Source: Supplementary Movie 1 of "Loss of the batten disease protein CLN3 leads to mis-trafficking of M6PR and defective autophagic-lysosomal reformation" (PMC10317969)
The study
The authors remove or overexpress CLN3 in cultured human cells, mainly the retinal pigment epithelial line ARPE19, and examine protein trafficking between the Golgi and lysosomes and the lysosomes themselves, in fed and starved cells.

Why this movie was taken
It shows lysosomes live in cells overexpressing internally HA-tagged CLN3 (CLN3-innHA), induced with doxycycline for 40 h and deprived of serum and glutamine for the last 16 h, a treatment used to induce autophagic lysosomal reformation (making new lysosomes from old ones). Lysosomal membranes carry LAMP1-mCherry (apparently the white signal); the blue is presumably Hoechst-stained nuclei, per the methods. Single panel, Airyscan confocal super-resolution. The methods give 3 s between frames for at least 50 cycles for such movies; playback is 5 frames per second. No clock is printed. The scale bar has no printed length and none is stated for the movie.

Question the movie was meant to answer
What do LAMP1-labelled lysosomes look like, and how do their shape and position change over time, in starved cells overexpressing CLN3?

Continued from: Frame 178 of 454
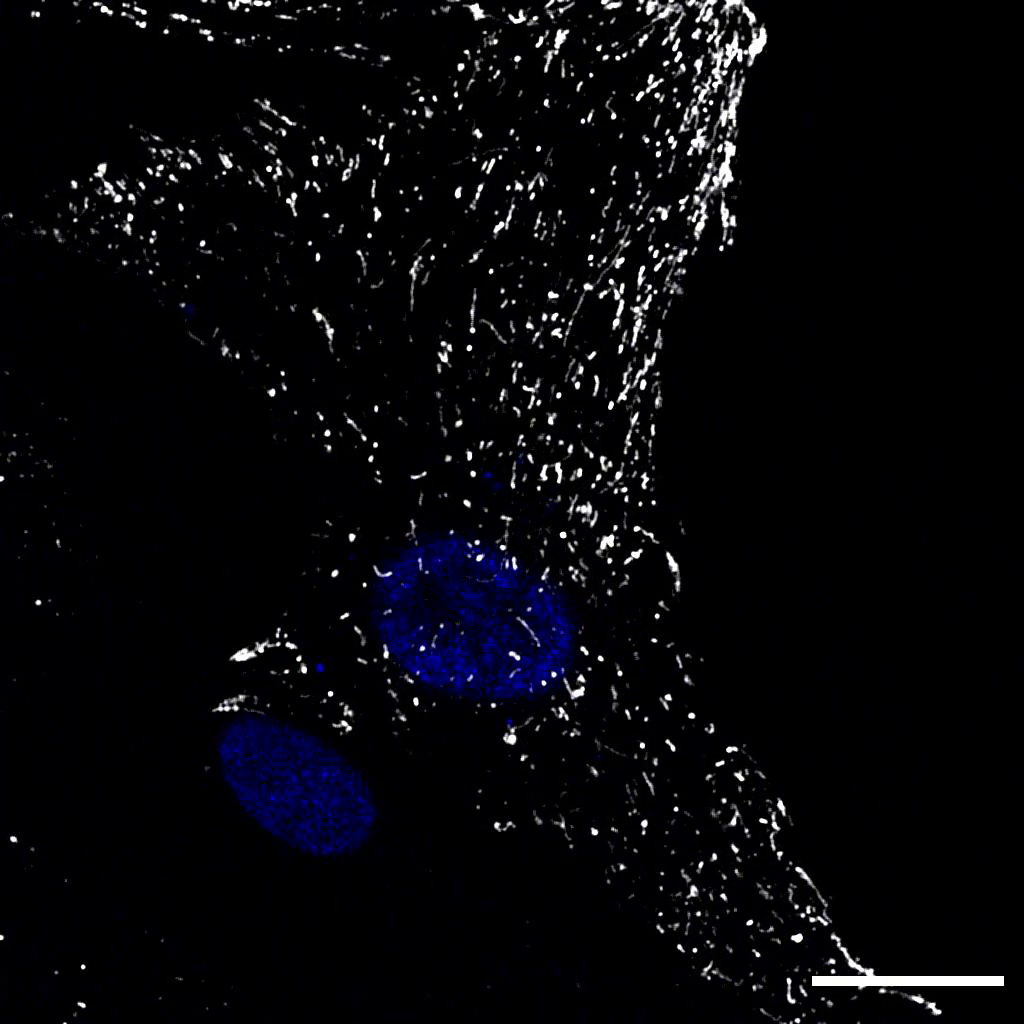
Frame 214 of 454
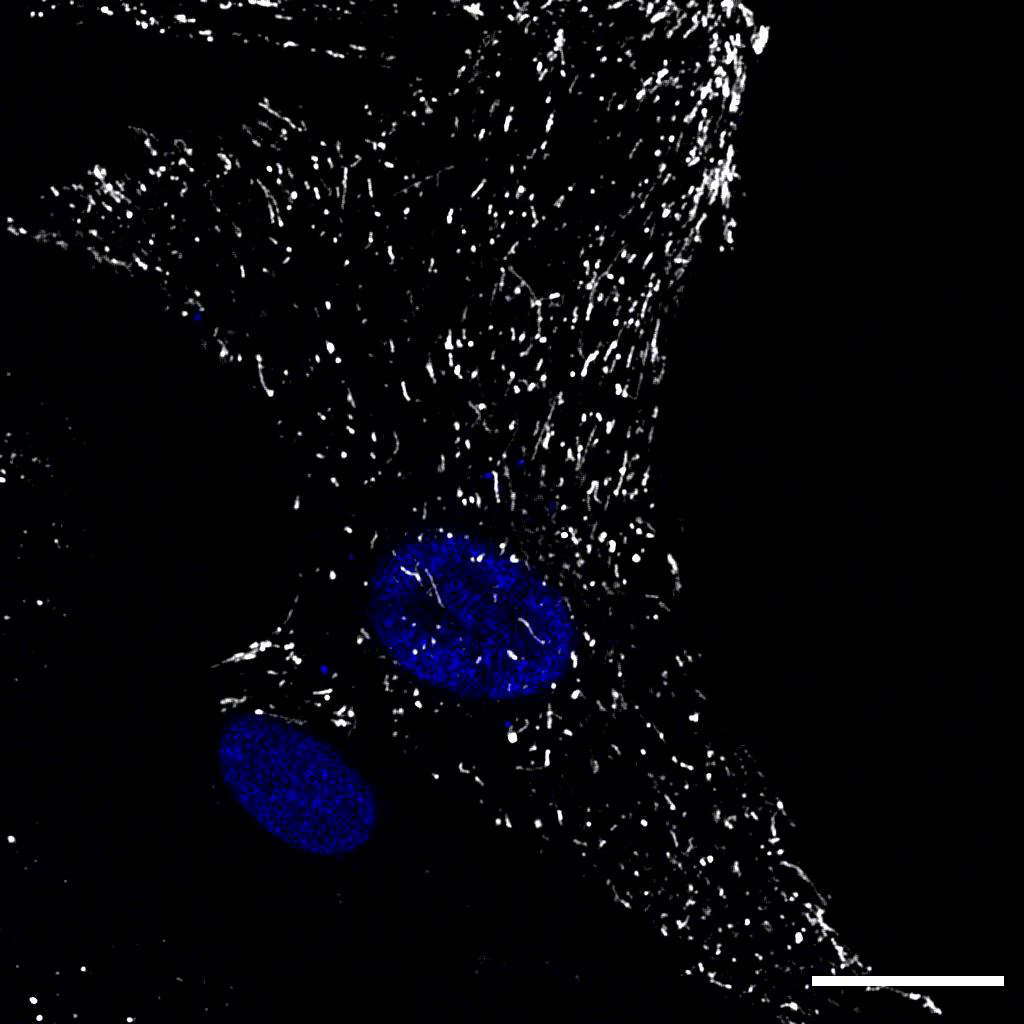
The lysosomes keep reshaping without net relocation, and one now appears to grow and then release a tubule. The elongated lysosome toward the concave margin draws its tail into a long beaded thread over the first half. The thread then separates from the bright punctum at its base and, in the next three images, lies progressively nearer the main nucleus, advancing roughly a seventh of the nucleus's length each time, while compact spots stay behind. At the stated 3 s per image this is steady directed movement, probably dynein or kinesin carrying a free tubule along a microtubule. It is what scission in lysosomal reformation would give, but a separate tubule that lay against the body and then left would look the same.

Over the main nucleus, a thread slides in from the upper edge, past a short bright rod, and ends well inside the nuclear outline, so lysosomes travel along the nuclear surface too. In mid-arm, a thin lengthwise tubule appears in the second half and gains an oblique limb meeting it near a bright swelling, probably membrane pulled along a second microtubule, or simply an overlap.

The round lysosome below the main nucleus and a curved tubule over that nucleus persist, but the arc of lysosomes on the nucleus's outer side shrinks to a short segment. The upper arm stays full, so starvation still drives no perinuclear gathering here.

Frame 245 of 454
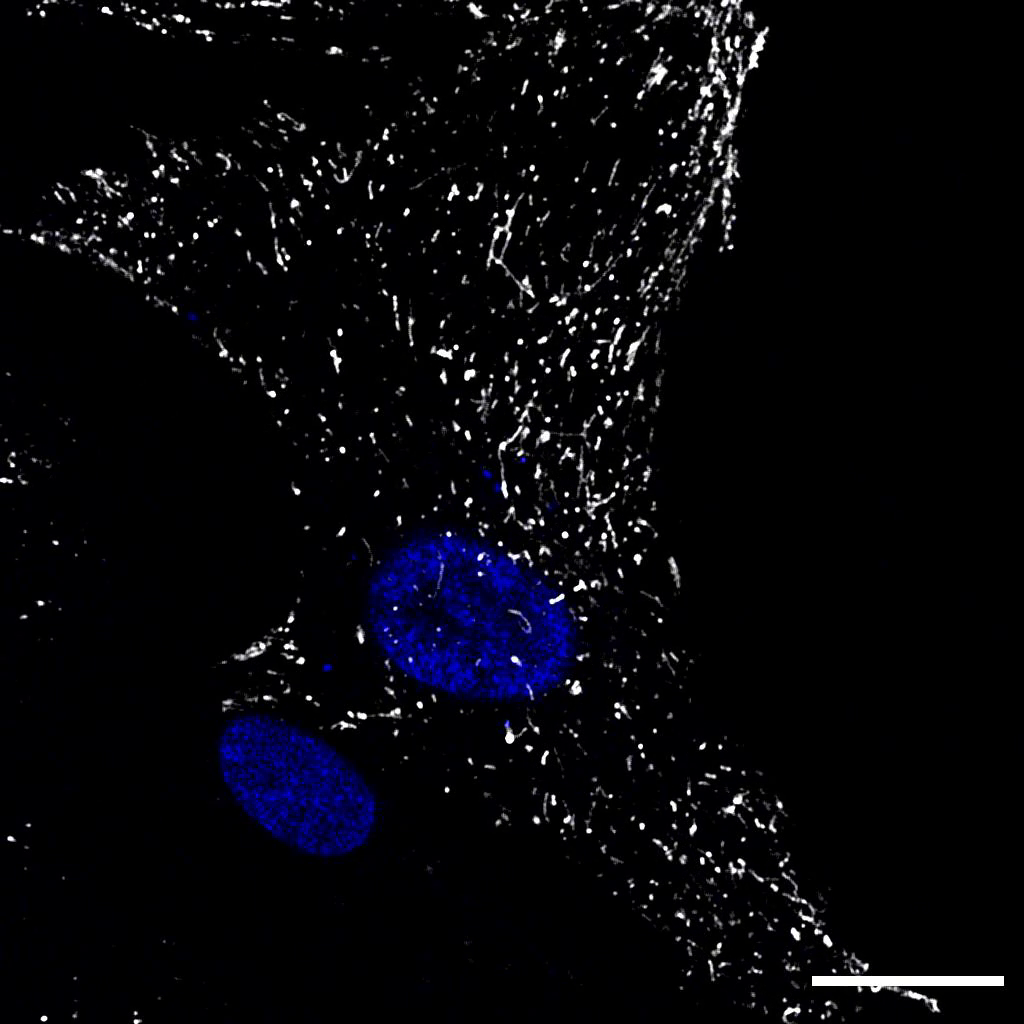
The lysosomes are building more elaborate, joined-looking tubules in the upper arm while the population stays dispersed. The two-limbed tubule in mid-arm first loses its lengthwise limb, while the oblique one extends into a thin arch from a bright swelling. The arch holds for much of the interval, so tubules here can persist uncut. Late and abruptly, a small loop with a trailing limb occupies that place. Membrane pulled along crossing microtubules and fused where it meets could close such a loop, but overlapping tubules would look the same.

Just above the main nucleus, branched threads with a cross-link also appear late, suggesting that tubule growth or joining is locally favoured, although a small focus change could have revealed some of them. Over the nucleus, a curved tubule folds into a hook, so its apparent persistence did not mean a fixed shape. The round lysosome below still barely moves, and scission remains unresolved.

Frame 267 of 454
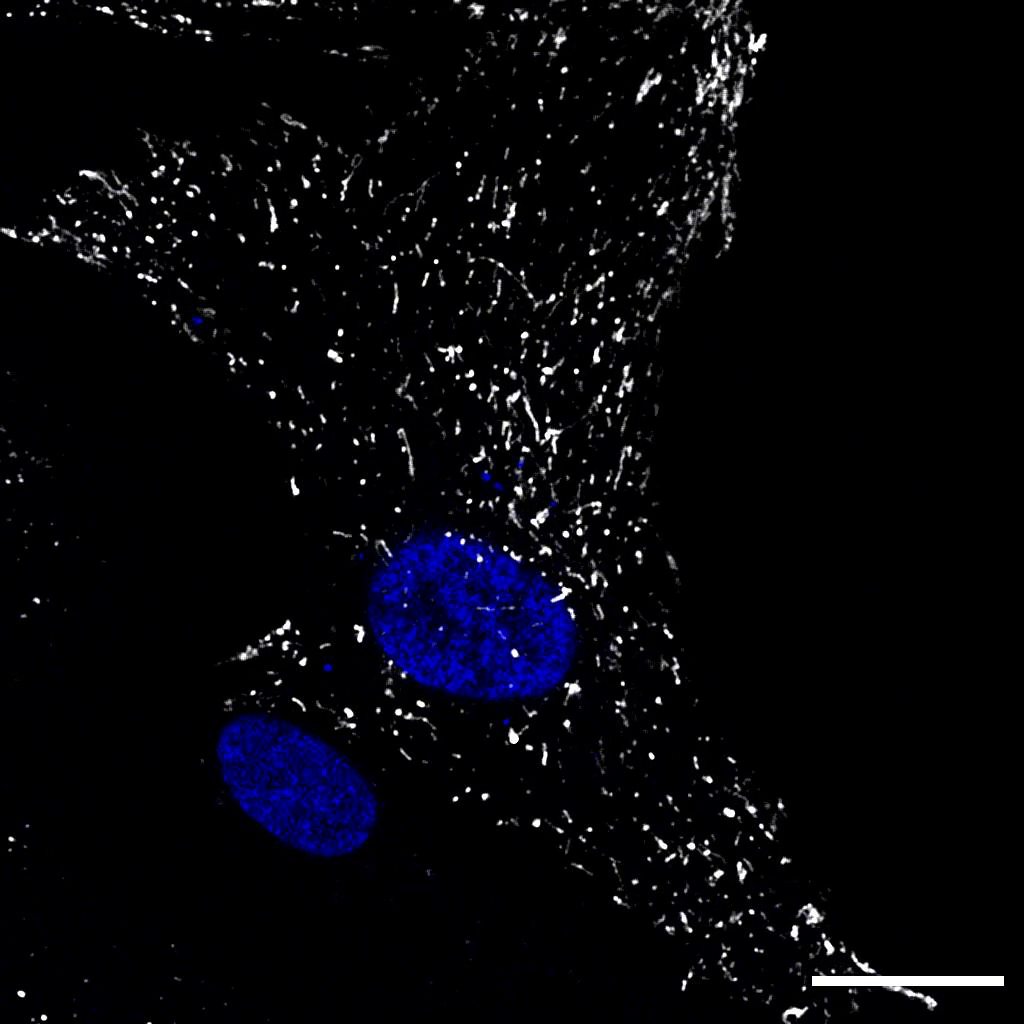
The lysosomes now take apart several of their elaborate tubules while the population stays dispersed, so joined shapes are transient here. The mid-arm loop keeps its form through the first third of the interval, then opens into a bent thread; its trailing limb holds nearly the same line before only a faint arch remains. If the loop was one lysosome, its membrane was probably cut or detached at a junction; if two tubules merely overlapped, they slid apart. The slow opening and shared line favour a tubule held on a lasting track, but do not decide between these.

The cross-linked threads above the main nucleus go sooner, replaced by short rods and puncta, as scission would give, though no cut is seen. Tubulation continues nearby: a lengthwise thread toward the concave side lengthens midway and persists. Over the nucleus, the hook unfolds into a thin, straighter thread, probably as tension on it changed.

The outer margin bundle fades late, possibly through slight focus drift. The round lysosome below the nucleus still barely moves.

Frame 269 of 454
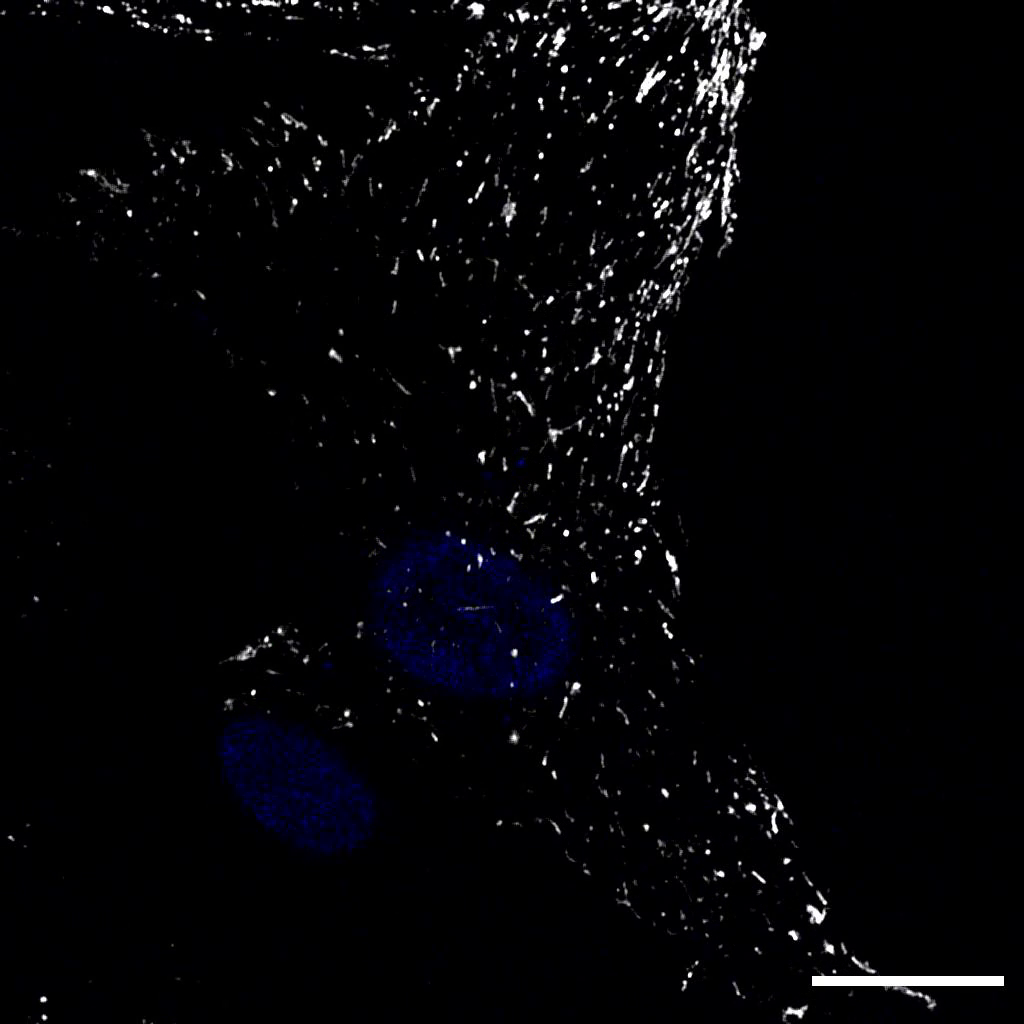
The lysosomes have probably not relocated. The optical section has shifted again, because within two frames both nuclei dim, the outer margin bundle returns in force, and LAMP1 fades along the concave side and around the main nucleus. Motors could not redistribute that many lysosomes so fast. The bundle's recent fading was therefore most likely focus drift, and some of the preceding tubule loss, including the cross-linked threads', may have been too.

The contrast between the two sides suggests that their lysosomes lie at different heights, with the margin population perhaps nearer the substrate, though a tilted cell or section would look similar. Lysosomes that span both levels stay recognisable: the fine thread and several puncta over the nucleus, the rod at its outer edge and the branched structure above it. The round lysosome below appears smaller and dimmer in place, as a different slice through it would. The lengthwise concave-side thread is now only faint, which does not show that it was cut.

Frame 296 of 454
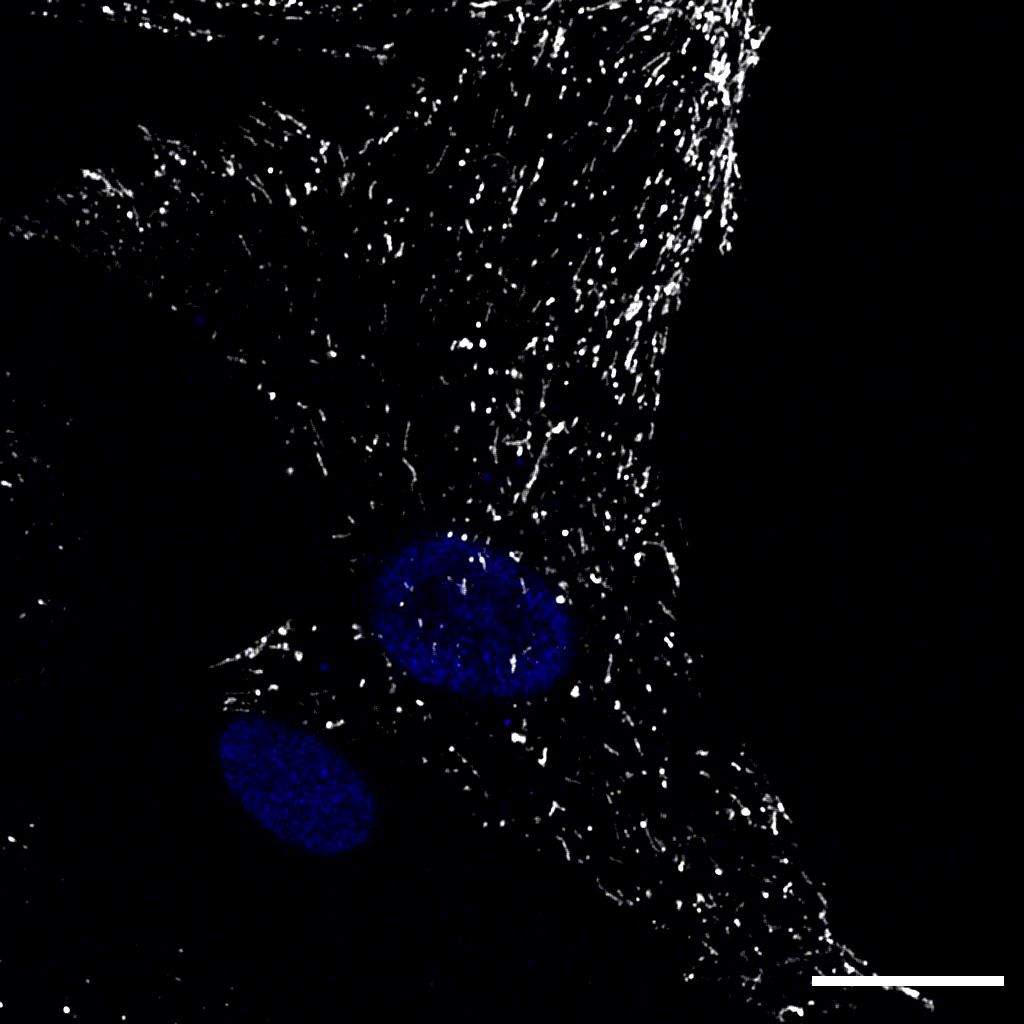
A lysosome above the main nucleus is being drawn into a long tubule, while the population stays dispersed. The branched body there first trails a faint thread toward the nucleus, which becomes a long, gently curved tubule by mid-interval. It then persists, ending brighter and straighter, with the bright body still near its starting place. Dynein pulling membrane toward the cell centre against an anchored body could do this, though the movie shows neither motor nor microtubule polarity, and another lysosome aligning with it could contribute.

In mid-arm, a compact lysosome gives way to a short row of puncta, possibly by fission, but separate lysosomes gathering would look the same. The fine thread over the nucleus is replaced by shorter, differently oriented ones.

Early on, both nuclei and LAMP1 on the concave side brighten together, so focus has shifted again; the round lysosome below the nucleus brightens in place. The margin bundle stays bright throughout, but the concave side regains only about half its brightness before the focus jump, so the two sides still probably lie at different heights.

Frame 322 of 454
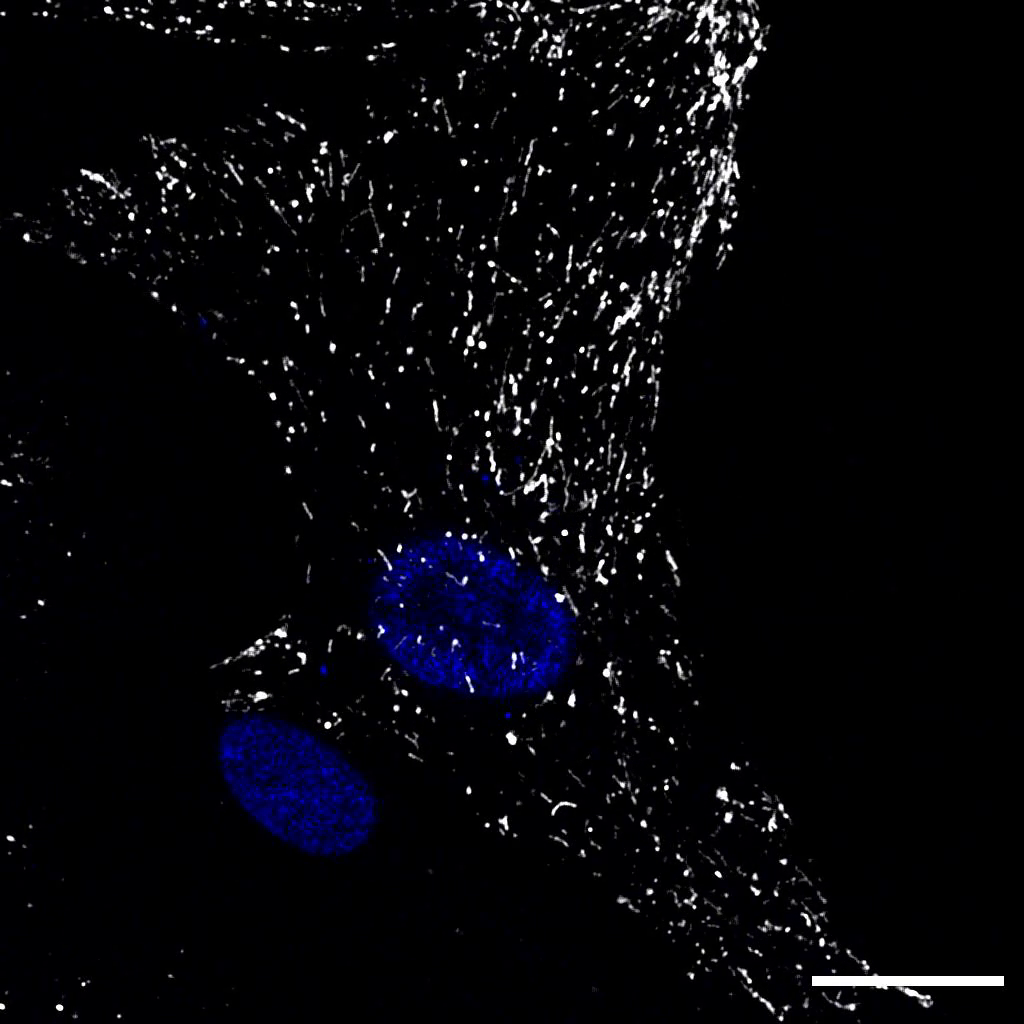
The long tubule above the main nucleus breaks up, while the lysosome population stays dispersed. The tubule and its branched body remain recognisable for about the first half of the interval, as its inner end bends into a hook. Within two or three images it then gives way to shorter, separate rods, and curved and branched threads later occupy the area. Scission, retraction toward the body or sliding apart of overlapping lysosomes could all do this. The break-up is fast compared with the tubule's earlier persistence, so it probably lost its tension or was cut, though no cut is seen.

On the outer side of the arm, slender lengthwise tubules become more numerous in the second half, probably as motors draw membrane along parallel microtubules. The main nucleus brightens gradually, so slight focus drift may have revealed some of them.

The row of puncta in mid-arm stays in place and tightens into a close pair instead of scattering, which weakens my suggestion of fission. The round lysosome below the nucleus still barely moves.

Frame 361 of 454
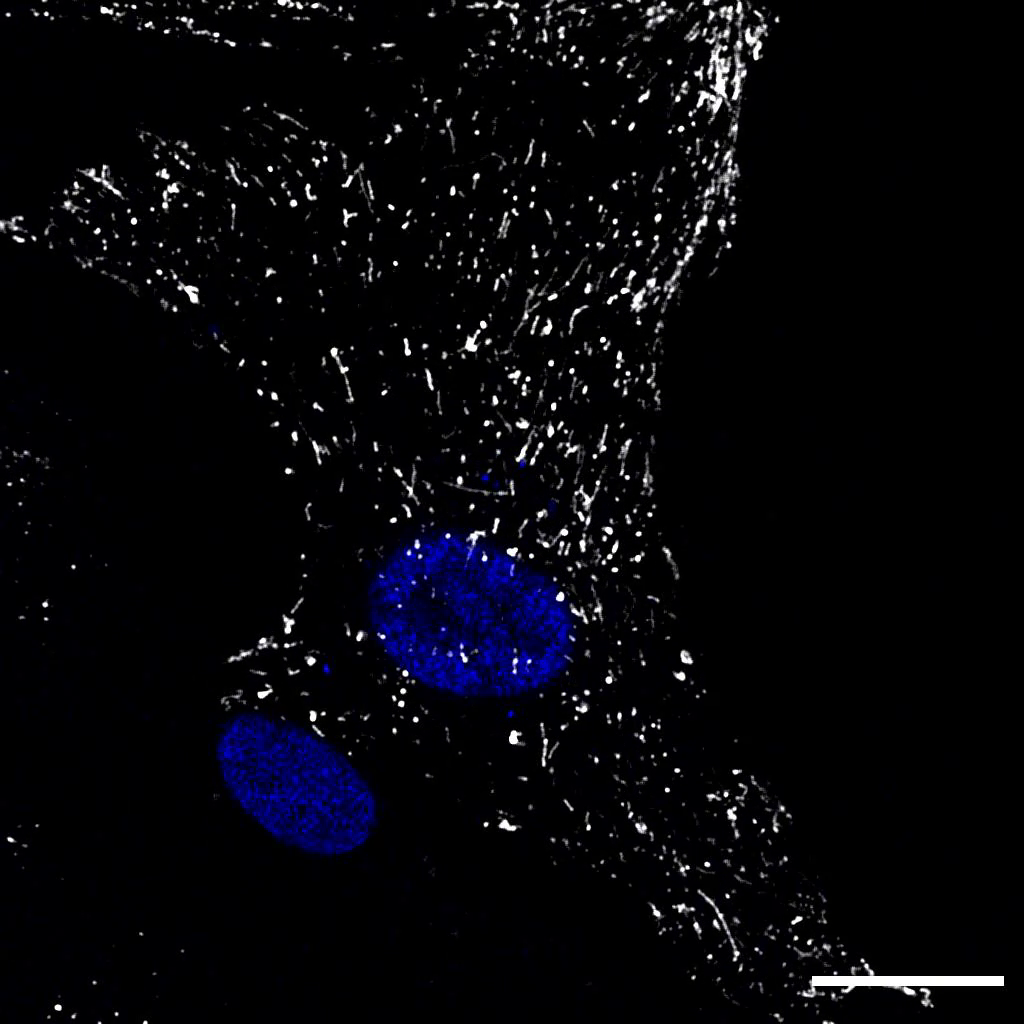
Lysosomes keep tubulating in different directions, and one tubule above the main nucleus now runs across the cell's long axis. It appears early as a curved thread, flattens within the first half and then holds nearly the same line to the end. Motors probably pulled it taut along a microtubule skirting the nucleus, and its persistence again shows that tubules are not always cut promptly.

Toward the concave side, a tubule is shorter-lived: a thin thread ending in a bright punctum lengthens, bends into a hook, then gives way to shorter pieces, through scission, retraction or loss of focus. In mid-arm, the close pair of puncta becomes a compact body with short limbs, so clustering or fusion now seems likelier than fission there, though contact without fusion would look alike.

The main nucleus brightens further, so focus drift may contribute to the appearance and loss of fine threads. The round lysosome below it stays put, and the population remains dispersed.

